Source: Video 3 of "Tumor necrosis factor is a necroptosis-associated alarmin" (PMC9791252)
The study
The authors use cultured human cells to ask which molecules released by cells dying by necroptosis, a lytic form of programmed death, could drive inflammation. One part follows the cleavage (shedding) of membrane-bound TNF by ADAM proteases in single living cells.

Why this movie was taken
By file number and caption it is the control of a set of three: wild-type 293T cells without the death-inducing MLKL1-201 construct (the companions express it, with or without ADAM10/17). No label in the frames confirms the genotype. Cells carry a doxycycline-inducible TNF reporter and a nuclear BFP (not in the overlay); 1 µg/ml doxycycline was given, and imaging began about 4 h later. Grey: brightfield. Red: mCherry on TNF. Green: Alexa 488 nanobody in the medium, which binds only the cleaved reporter. Single panel, 63x objective. The printed clock runs from 0 to about 6 h; the caption says one image per 6 min, although the file has more frames. The scale bar's length is not stated for the movie.

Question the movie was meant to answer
Does the cleaved-TNF signal change over time in these cells, where, and how quickly?

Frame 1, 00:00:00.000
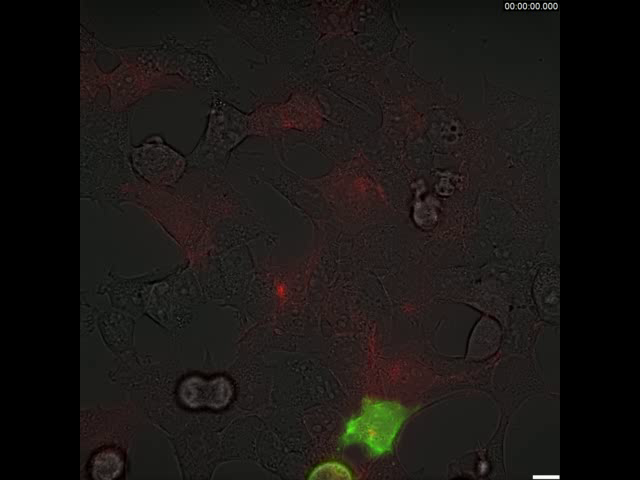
These 293T cells are making a TNF reporter switched on by doxycycline about 4 h ago. TNF is built as a membrane-anchored precursor that travels through the ER and Golgi to the surface, where ADAM proteases, chiefly ADAM17, can cut it just outside the membrane and release the soluble cytokine. In the published reporter of this design (PMC7939438), mCherry sits on the cytosolic tail and the nanobody binds only the new end of the cut stub left in the membrane. mCherry therefore follows cut and uncut reporter alike, and nanobody on a cell marks stubs, not released TNF. The file is listed as the wild-type control without the death-inducing MLKL construct, but nothing in the frames confirms that, and neither companion movie has a nanobody-positive cell at its start. Whether this shedding is baseline is open.

Expression is already uneven: some cells carry diffuse mCherry with brighter compact patches, probably reporter in the Golgi region, while neighbours have almost none. Cleaved TNF is obvious in only two adjacent cells, one spread with pointed edges and one rounded with a stronger rim, as expected for surface binding. They may have induced the reporter earlier or more strongly, or have more active protease; nanobody entry through a leaky membrane is a less likely alternative for the spread cell. Most other mCherry-positive cells lack clear nanobody signal, so having the reporter does not yet mean detectable cleavage. The culture is broadly healthy: most cells are spread and one two-lobed cell is finishing division, though a blebbed, rounded cluster may be dying.

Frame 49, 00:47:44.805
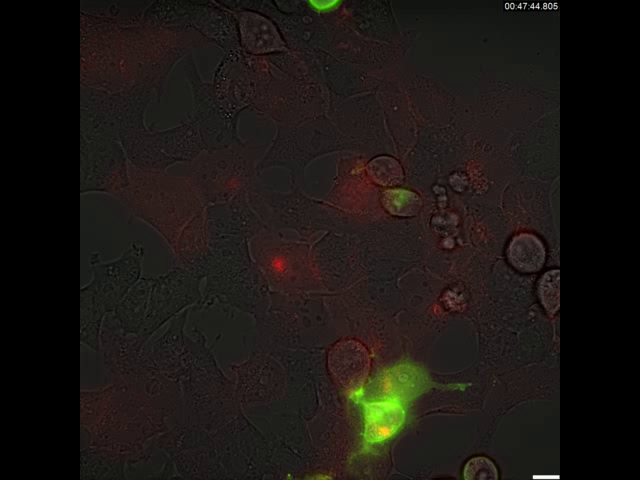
More cells are now cutting TNF, each on its own schedule. The clearest is the mCherry-positive neighbour above the bright spread cell: nanobody appears first as a speck at the tip of its thin process by about 12 min, extends along the process by 24 min, covers the cell by 36 min and strengthens by 48 min. This outside-in order suggests that cut stubs build up on the surface as reporter reaches it from the Golgi, where a compact mCherry patch persists. A sudden membrane leak should instead fill the cell at once, and this cell stays spread.

A cell at the upper edge and one of a rounded pair also became positive by about 24 min, so shedding is not confined to one neighbourhood. Many mCherry-positive cells remain negative, perhaps because too little reporter has reached the protease.

Cells with and without cut TNF are dying. The rounded, rim-labelled cell present at the start turned granular by 6 min and was a ragged, still labelled mass by 12 min. Another rounded cell shrank to a granular body between 30 and 36 min without clear nanobody signal, so death alone does not label a cell. The dividing cell had separated into two daughters by 6 min.

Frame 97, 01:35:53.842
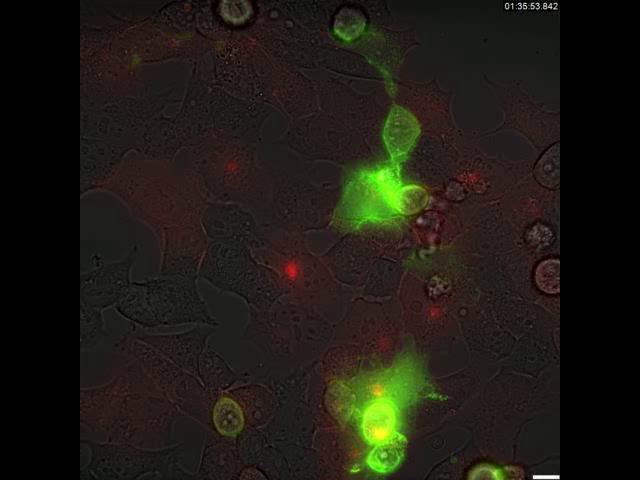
Shedding now spreads through groups of touching cells. Around the rounded pair, the upper cell gains a cleaved-TNF rim between 60 and 66 min. By 72 min the spindle-shaped cell above is positive and the spread mCherry-positive cell beside the pair is faintly so, with the strongest signal where it meets the pair. That spread cell brightens sharply by 78 min while staying flat, and a cell further along the chain follows by 90 min. Sister cells may have induced TNF together, or contact may concentrate substrate and protease; transfer of cut TNF or membrane between neighbours is also possible.

Onset is not purely contact-driven: a separate cell near the lower edge shows a local spot at 66 min, then surface signal by 72 min, and later rounds up. The cell with the brightest compact mCherry patch stays negative, probably because its reporter is held before the surface.

Rounding has two meanings here. A mCherry-bearing rounded cell beside the lower bright cluster splits into two smaller spheres between 60 and 66 min, and they begin to flatten by 96 min, so this was mitosis. The flat, already positive cell below the cluster instead rounds by 90 min and collapses by 96 min. Another rounded cell collapses by 60 min without nanobody, so death still does not set the timing.

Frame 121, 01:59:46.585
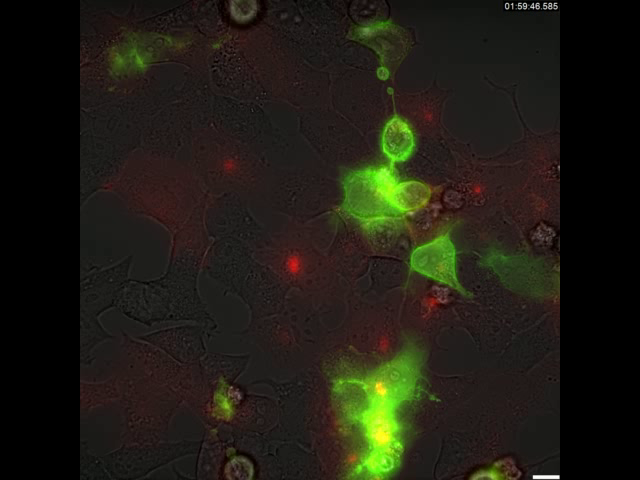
TNF shedding keeps recruiting new cells, and in each it switches on within minutes. A spread cell below the upper group has only a faint cleaved-TNF haze at 96 min, is patchily positive at 102 min, covered by 108 min, and outlined by a crisp rim by 120 min. A neighbour further out goes from barely positive at 114 min to clear at 120 min. Shedding also starts away from the chain: a flat cell at the upper left shows a speck at 96 min, a clear patch at 102 min and signal over much of its body by 120 min. All three stay flat, supporting cleavage at the surface rather than lysis. The two chain cells lie near blebbing cells, so signals from dying neighbours could activate their ADAMs, but reporter reaching the surface would explain this too. The cell with the brightest compact mCherry patch remains negative, so total reporter poorly predicts shedding.

Other positive cells round up or collapse. The spindle cell rounds between 114 and 120 min; its process thins into a beaded thread, and its rim brightens, probably as membrane is gathered. An isolated rounded cell collapses into positive fragments between 102 and 108 min. In the same interval the brightest rounded cell, smooth at 102 min, becomes a granular remnant, probably also by dying. Both carried cut TNF well before they broke up.

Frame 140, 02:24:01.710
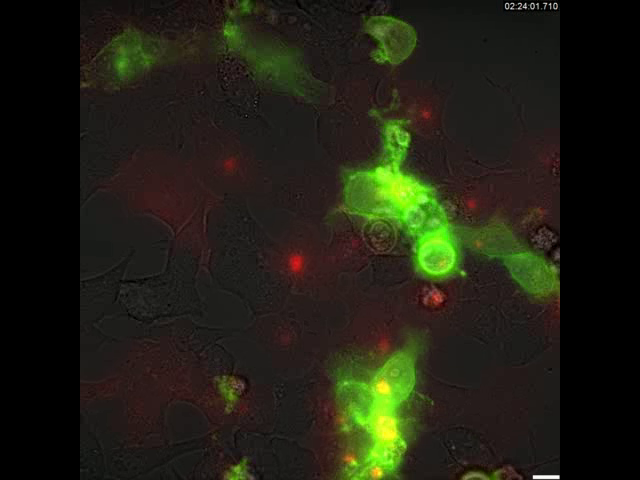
Shedding keeps recruiting flat cells, while several already positive cells now round up and break apart. Near the upper edge, a spread cell unmarked at 126 min is faintly positive at 138 min and clear along its length by 144 min. A flat cell beside the outlying positive one follows the same course from about 132 min.

The crisp-rimmed cell becomes teardrop-shaped by 132 min and round by 138 min, leaving a short tail; its rim brightens, partly because the surface is now seen edge-on. The spindle cell, round at 120 min, is ragged by 126 min, and the rounded partner in the pair breaks up by 138 min, so both are probably dying. Large blebs beside the pair, pale at 132 min, then gain nanobody.

Cleavage preceding collapse fits an early stage of regulated death. In other cells, phosphatidylserine exposure is needed for ADAM17 shedding (PMC4866515), and necroptotic as well as apoptotic cells expose it before they rupture (PMC5501695), so the order alone does not say which death this is. Two round, weakly labelled cells, one at the upper left and one near the lower edge, are replaced by positive fragments by 126 and 138 min, where leakage could contribute. The cell with the brightest mCherry patch remains negative.

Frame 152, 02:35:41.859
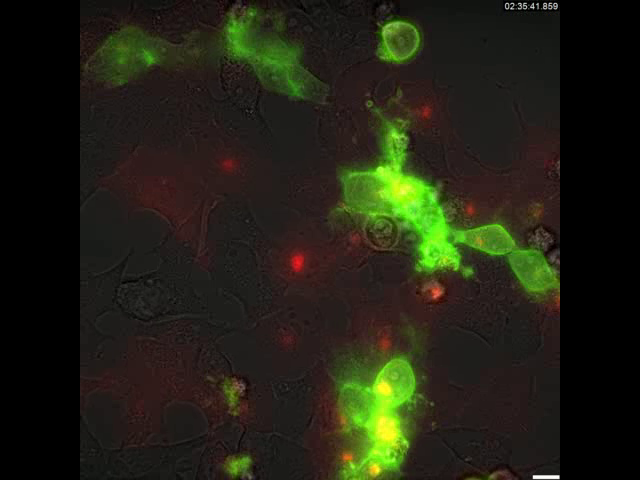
The cells that shed TNF earlier are contracting and breaking up in sequence, outward along the chain. The crisp-rimmed cell, round at 144 min, loses its outline by 150 min and is a ragged, strongly nanobody-positive mass by 156 min, about 50 min after its first clear signal. Its recently positive flat neighbour narrows into a spindle by 156 min, its rim sharpening; membrane gathering and more cleavage could both contribute. The next cell out also gains clearer edges. Whether these two will die is not yet known.

Contraction alone need not mean death: the lobed cell near the upper edge becomes smoothly round, and the tapered cell above the lower cluster pulls in its tip, both with intact rims. The flat cell at the upper left group brightens and stays spread.

A shrunken, blebbed cell just below the collapsing one keeps strong mCherry but little nanobody, so reporter plus death does not guarantee detectable cleavage, and nearby debris does not simply label its neighbours. The cell with the brightest compact mCherry patch remains negative.

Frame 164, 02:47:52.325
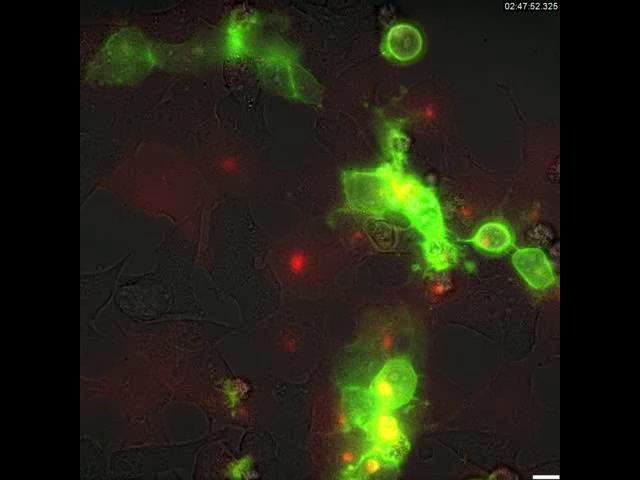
The wave of contraction moves one cell further along the chain, again after TNF cleavage. The recently spindle-shaped neighbour of the collapsed mass shortens to a teardrop on fine retraction threads by 162 min and is round on a single thread by 168 min, its rim brighter. This repeats the crisp-rimmed cell's course before it broke up, so it may have entered the same death programme, but its outline is still smooth and intact. The next cell out narrows and gains a sharper edge without rounding. The rounded cell at the upper edge also keeps a smooth rim, so rounding does not lead to immediate collapse.

Recruitment continues: above the lower cluster, a flat cell with a compact mCherry patch gains a faint, broad nanobody haze by 168 min, probably early surface cleavage, although out-of-focus light from the cluster may contribute. In the upper left group, cleaved TNF sharpens into lines where flat cells meet, as expected for apposed membranes seen edge-on; a small focus change could add to this. The cell with the brightest mCherry patch remains negative.

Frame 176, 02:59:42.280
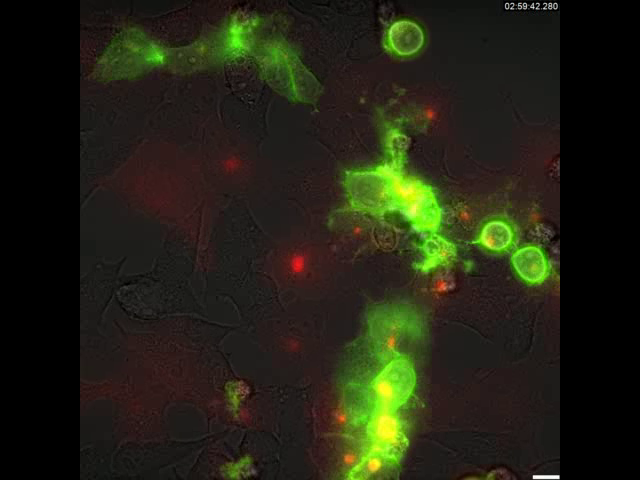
Shedding is now firmly established in the flat cell above the lower cluster. Its faint haze at 168 min becomes a clear cell-wide nanobody signal by 174 min and is brighter by 180 min, strongest at the end away from the cluster. That settles the earlier doubt, since stray light would fade with distance. The cell stays spread around its mCherry patch, so reporter probably now reaches the surface and is cut there without lysis.

Along the chain, contraction reaches the outermost positive cell: it shortens by 174 min and is a compact oval with a brighter rim by 180 min. The neighbour that rounded earlier remains intact on its thread, so its death is still unproven. Beside them, the large bright mass pulls back by 174 min, leaving the ragged remnant joined by a narrow link, probably as residual adhesions give way.

In the upper left group, cleaved TNF at one cell contact condenses from a line into a patch, perhaps as membrane gathers there. The cell with the brightest mCherry patch remains negative.

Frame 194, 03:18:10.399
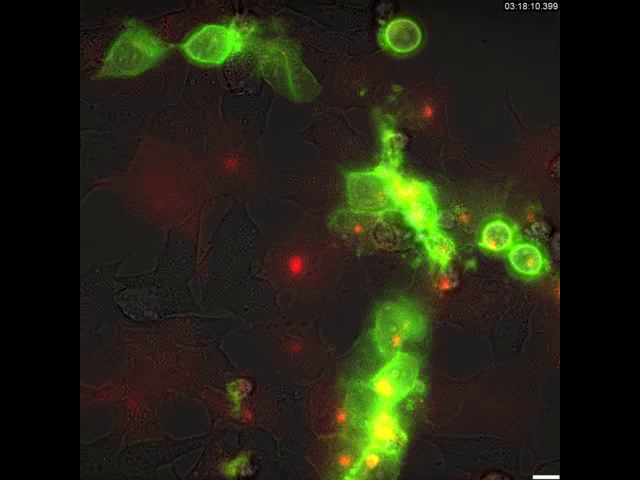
Contraction after TNF cleavage now appears in the upper left group, away from the chain. The flat middle cell gains a sharper edge by 186 min, narrows by 192 min and pulls into a compact, bright-rimmed lens shape by 198 min. Its contact with the left neighbour, where cleaved TNF had formed a patch, thins to a short tether, so that patch probably marked membrane gathering as the junction came apart. Gathering of surface may explain much of the brightening, though further cleavage could add to it.

The two chain cells, both round by 198 min, now touch and keep intact rims. The first has been round for about 30 min, longer than the crisp-rimmed cell lasted before collapsing, so the time from rounding to any collapse varies between cells.

In the lower cluster, the smooth oval cell turns angular by 192 min and has small nanobody-positive blebs beside it by 198 min, while the flat cell above it draws in. Recruitment continues more quietly: a flat cell behind the two rounded ones gains a faint haze from about 180 min, with labelled thin processes at its far margin. Light from its bright neighbours may add to the haze, but the labelled processes suggest surface cleavage. The cell with the brightest mCherry patch remains negative.

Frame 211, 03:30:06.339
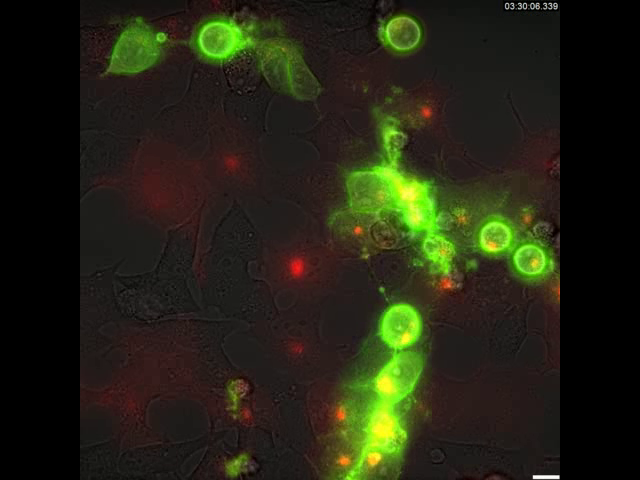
The flat cell above the lower cluster now contracts after shedding, as others have. It draws into a teardrop by 204 min and is round with a strong rim by 210 min, about 35 to 40 min after its clear cleaved-TNF signal appeared. The crisp-rimmed cell took a similar time. As it lets go, it stays tethered by short threads to the cell below and a long beaded one on the opposite side. The beads bind nanobody, so the stretched membrane probably carries cut stubs. Its smooth, sharply bounded outline argues against rupture so far; the retained mCherry patch does not test this, because the reporter is anchored in membrane.

The middle cell of the upper left group also completes rounding by 210 min; its left neighbour draws in, with a small round bleb near their tether. The two rounded chain cells separate slightly but stay intact, the first now for about 42 min. Mitotic rounding remains possible for individual cells, though none shows a furrow, and repeated rounding after cleavage suggests a shared stress or early death response.

Meanwhile flat cells are recruited slowly: the one behind the chain keeps brightening, and a flat mCherry-bearing cell beside the bright mass begins to show nanobody over its body.

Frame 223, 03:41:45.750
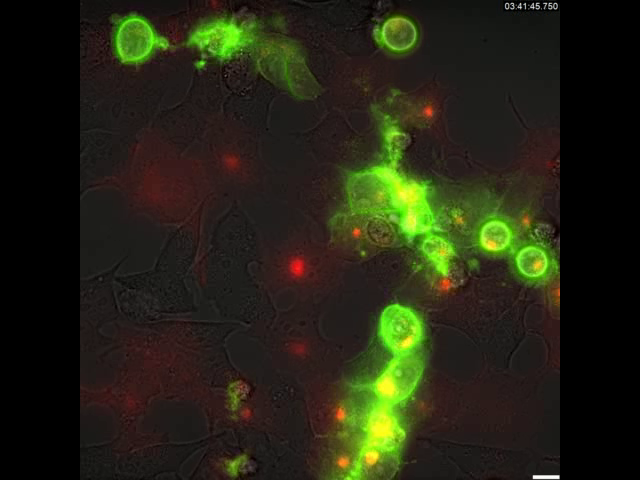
Two recently rounded cells collapse in the same interval. The middle cell of the upper left group keeps its round outline to 216 min, then is a ragged, nanobody-positive mass by 222 min, roughly 12 min after it finished rounding. In the lower cluster, the cell that rounded at 210 min loses its long beaded thread by 216 min, and by 222 min its smooth refractile outline has given way to a granular body with a dense core inside a labelled, angular envelope. As with the crisp-rimmed cell, cleavage, rounding and sudden collapse follow in that order, so cut TNF was on both surfaces well before they broke up. Sudden loss of refractility fits membrane rupture, as in necroptosis or late apoptosis; without a permeability dye this remains a guess. The lower cell's mCherry patch stays visible, as expected for membrane-anchored reporter even in a dead cell.

The left neighbour in the upper left group goes from tapered to rounded, its rim sharpening, with small blebs still on the side facing the collapsed cell. The two chain cells and the upper-edge cell stay intact, the first chain cell now for about 54 min, so the step from rounding to collapse varies widely. Flat cells beside the bright mass and behind the chain keep gaining a weak signal. The cell with the brightest mCherry patch remains negative.

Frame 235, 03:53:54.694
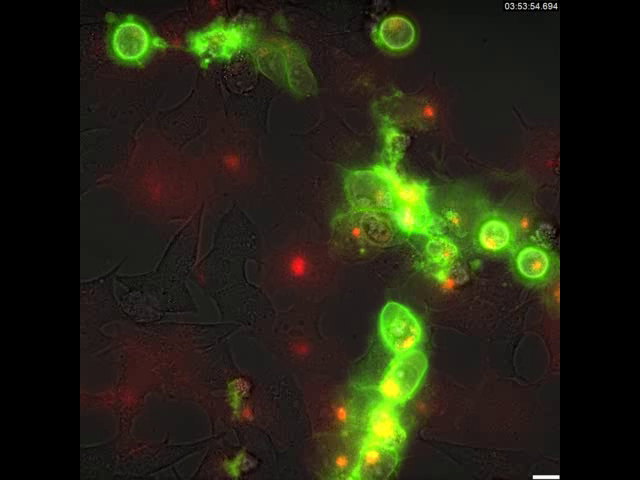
Contraction passes down the lower cluster, below the cell that has just collapsed. The cell beneath, long positive for cleaved TNF, is little changed at 228 min, then draws in to a compact oval by 234 min. Its rim sharpens, probably because its labelled surface is gathered and seen edge-on. The collapsed cell above keeps a lemon-shaped, nanobody-positive envelope around a granular core and does not regain a refractile outline. Cut stubs therefore stay on its membrane after collapse, and the smooth envelope does not show that the cell is alive.

In the upper left group, the left cell finishes rounding with small blebs at its edge, and the neighbouring flat region begins to shorten at its free end. The collapsed crisp-rimmed cell loosens into vesicles that still bind nanobody, so cut stubs probably persist on its remnants too.

Both rounded chain cells stay intact, the first for about 66 min. The flat cells behind the chain, beside the bright mass and near the upper centre keep a weak, rising nanobody signal without rounding, so slow cleavage accompanies the rapid events. The cell with the brightest mCherry patch remains negative.

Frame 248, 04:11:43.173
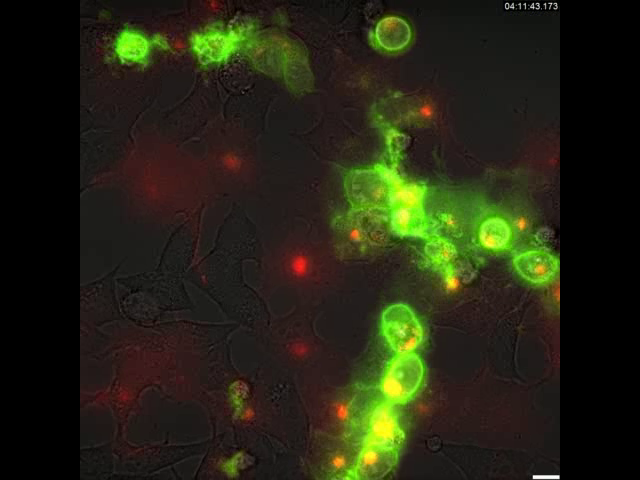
Two more rounded cells with cut TNF on their surface collapse, one quickly and one after a long delay. In the upper left group, the left cell loses its smooth outline by 240 min, soon after it finished rounding, and shrinks into a compact, ragged, nanobody-positive mass by 252 min. It repeats the middle cell's rapid course, with cleavage well before collapse.

The outermost chain cell stays round and refractile to 246 min. By 252 min it is a wider lens, and its bright edge and dark halo are replaced by a granular interior with one dense body. That sudden change fits collapse, with the labelled surface left as a slack envelope, better than respreading; its mCherry patch remains because the reporter is membrane-bound. It had been round for about an hour, so the delay from rounding to collapse ranges from minutes to about an hour. Its neighbour remains round and refractile, now for about 84 min.

In the lower cluster, the collapsed cell's labelled envelope develops a blunt lobe and a shallow waist, probably a passive shape change. The cell beneath becomes plumper and rounder. Flat cells in the centre continue to brighten weakly, and the cell with the brightest mCherry patch remains negative.

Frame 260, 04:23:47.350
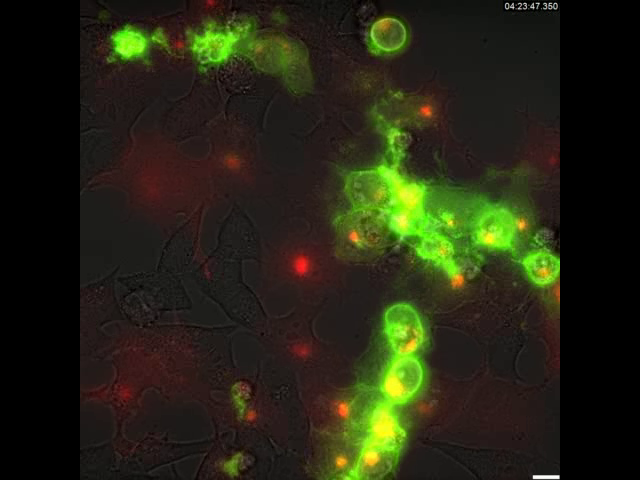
The last rounded chain cell now collapses, about 90 min after it rounded and long after it began cutting TNF. The inner cell is smooth and refractile at 252 min; by 258 min its rim and dark halo are gone, leaving a broader, granular, diffusely nanobody-positive body that persists at 264 min. This matches what happened to its outermost neighbour one frame earlier, so the loss of outline fits rupture, with the labelled membrane slumping outward, better than respreading. Its mCherry patch stays in place, as membrane-bound reporter would. The pair collapsed within about 6 min of each other, either by chance or because one affected the other.

The outermost remnant shrinks from a lens to a compact granular body on a short neck and does not regain a smooth edge.

Beside the bright mass, a flat mCherry-bearing cell is now clearly positive after a gradual rise over about an hour. Slow gain without rounding fits steady surface cleavage, though stray light from the mass may contribute. The collapsed cell in the lower cluster keeps its waisted envelope, and the cell with the brightest mCherry patch remains negative.

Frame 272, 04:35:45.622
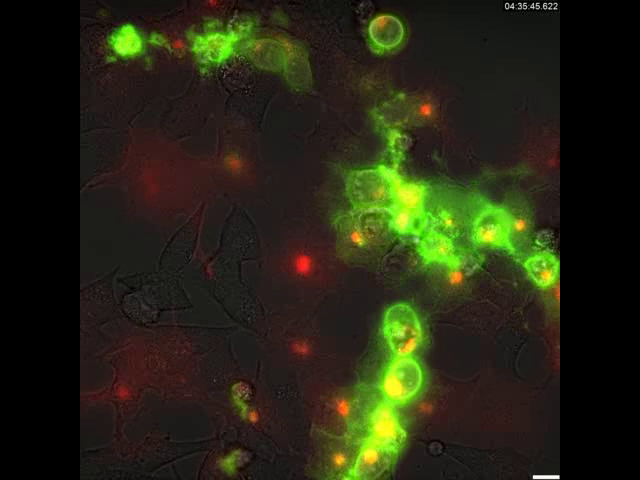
The collapsed cells change little, while flat cells keep gaining cleaved TNF. The inner chain remnant stays broad and granular and is drawn to a corner toward the outermost one by 276 min, probably by a surviving adhesion. Neither regains a refractile outline, so both are probably dead with cut stubs still on their membranes. Persisting nanobody therefore records past cleavage and does not show that a cell is alive or still shedding.

In the lower cluster, the collapsed cell's envelope loses its waist and is a smooth oval by 276 min, a further passive shape change around its dense core. The cell beneath becomes rounder and more refractile, with a sharp rim.

In the upper left group, the line of cleaved TNF still divides the remaining flat region into two outlines, each with its own mCherry patch, so these are two apposed cells that have stayed spread. A compact mCherry patch in the left half of the culture gains a slight nanobody tint by 276 min, perhaps early cleavage, but this needs confirming. The cell with the brightest patch remains negative.

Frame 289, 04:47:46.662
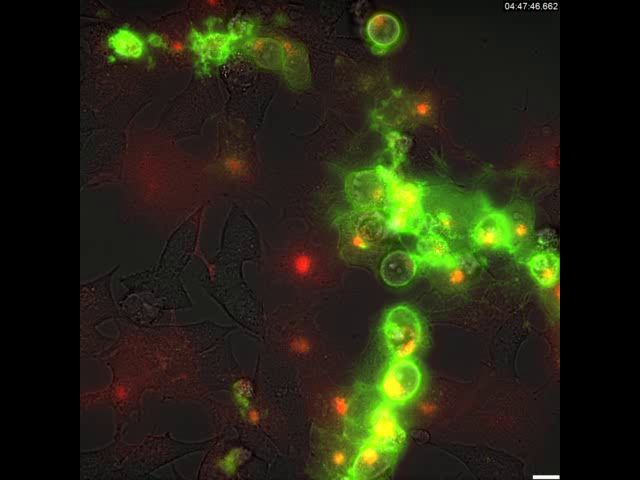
A cell below the bright mass rounds up within about 12 min, this time with very little cleaved TNF on it beforehand. Barely marked by nanobody at 276 min, it is a smooth oval with a thin labelled rim by 282 min and round by 288 min. Its surface probably already carried a few cut stubs that became visible when gathered and seen edge-on, though new cleavage during rounding is possible. Heavy TNF cleavage therefore does not seem necessary for rounding. Early death, stress or entry into mitosis could each explain it; no furrow is visible, and its clean outline argues against rupture so far.

In the left half, the nanobody tint noted at 276 min now extends as a faint haze over the flat cell around its mCherry patch. That supports slow, early surface cleavage far from the bright clusters.

The two collapsed chain cells stay granular and labelled. The lower rounded cell keeps a smooth refractile outline beneath its collapsed neighbour, and the cell with the brightest mCherry patch shows no clear nanobody around it.

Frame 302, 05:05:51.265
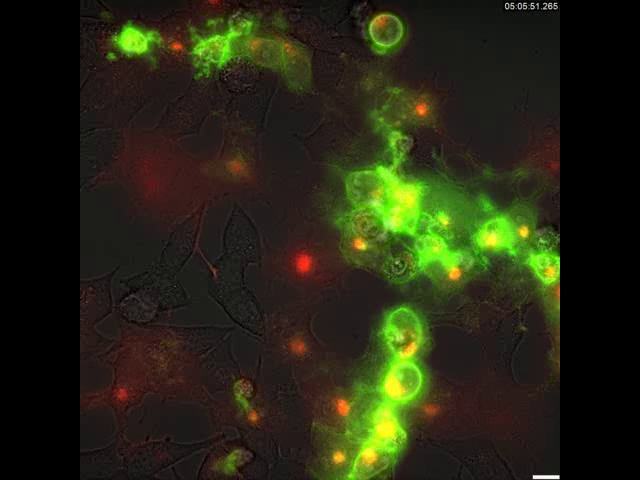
The cell that rounded below the bright mass now collapses, with little cleaved TNF on it from start to finish. It stays smooth and round to 294 min, then by 300 min its bright edge is gone and it is a granular body around a dense core, which persists at 306 min with only a thin, patchy edge of nanobody. Rounding followed within about 12 min by collapse fits regulated death and makes mitosis unlikely. It follows the same course as the strongly labelled cells, so heavy TNF cleavage is not required for this death. Nor does the collapse flood the cell with nanobody, so death alone does not produce a strong signal; this cell probably had little cut reporter.

Elsewhere, slow recruitment may continue: a flat, diffusely mCherry-positive cell in the lower left gains a faint, speckled nanobody tint by 306 min, still to be confirmed. The lower rounded cell and the upper-edge round cell keep smooth outlines, while the two chain cells remain as labelled remnants. The cell with the brightest mCherry patch still shows no clear surface signal.

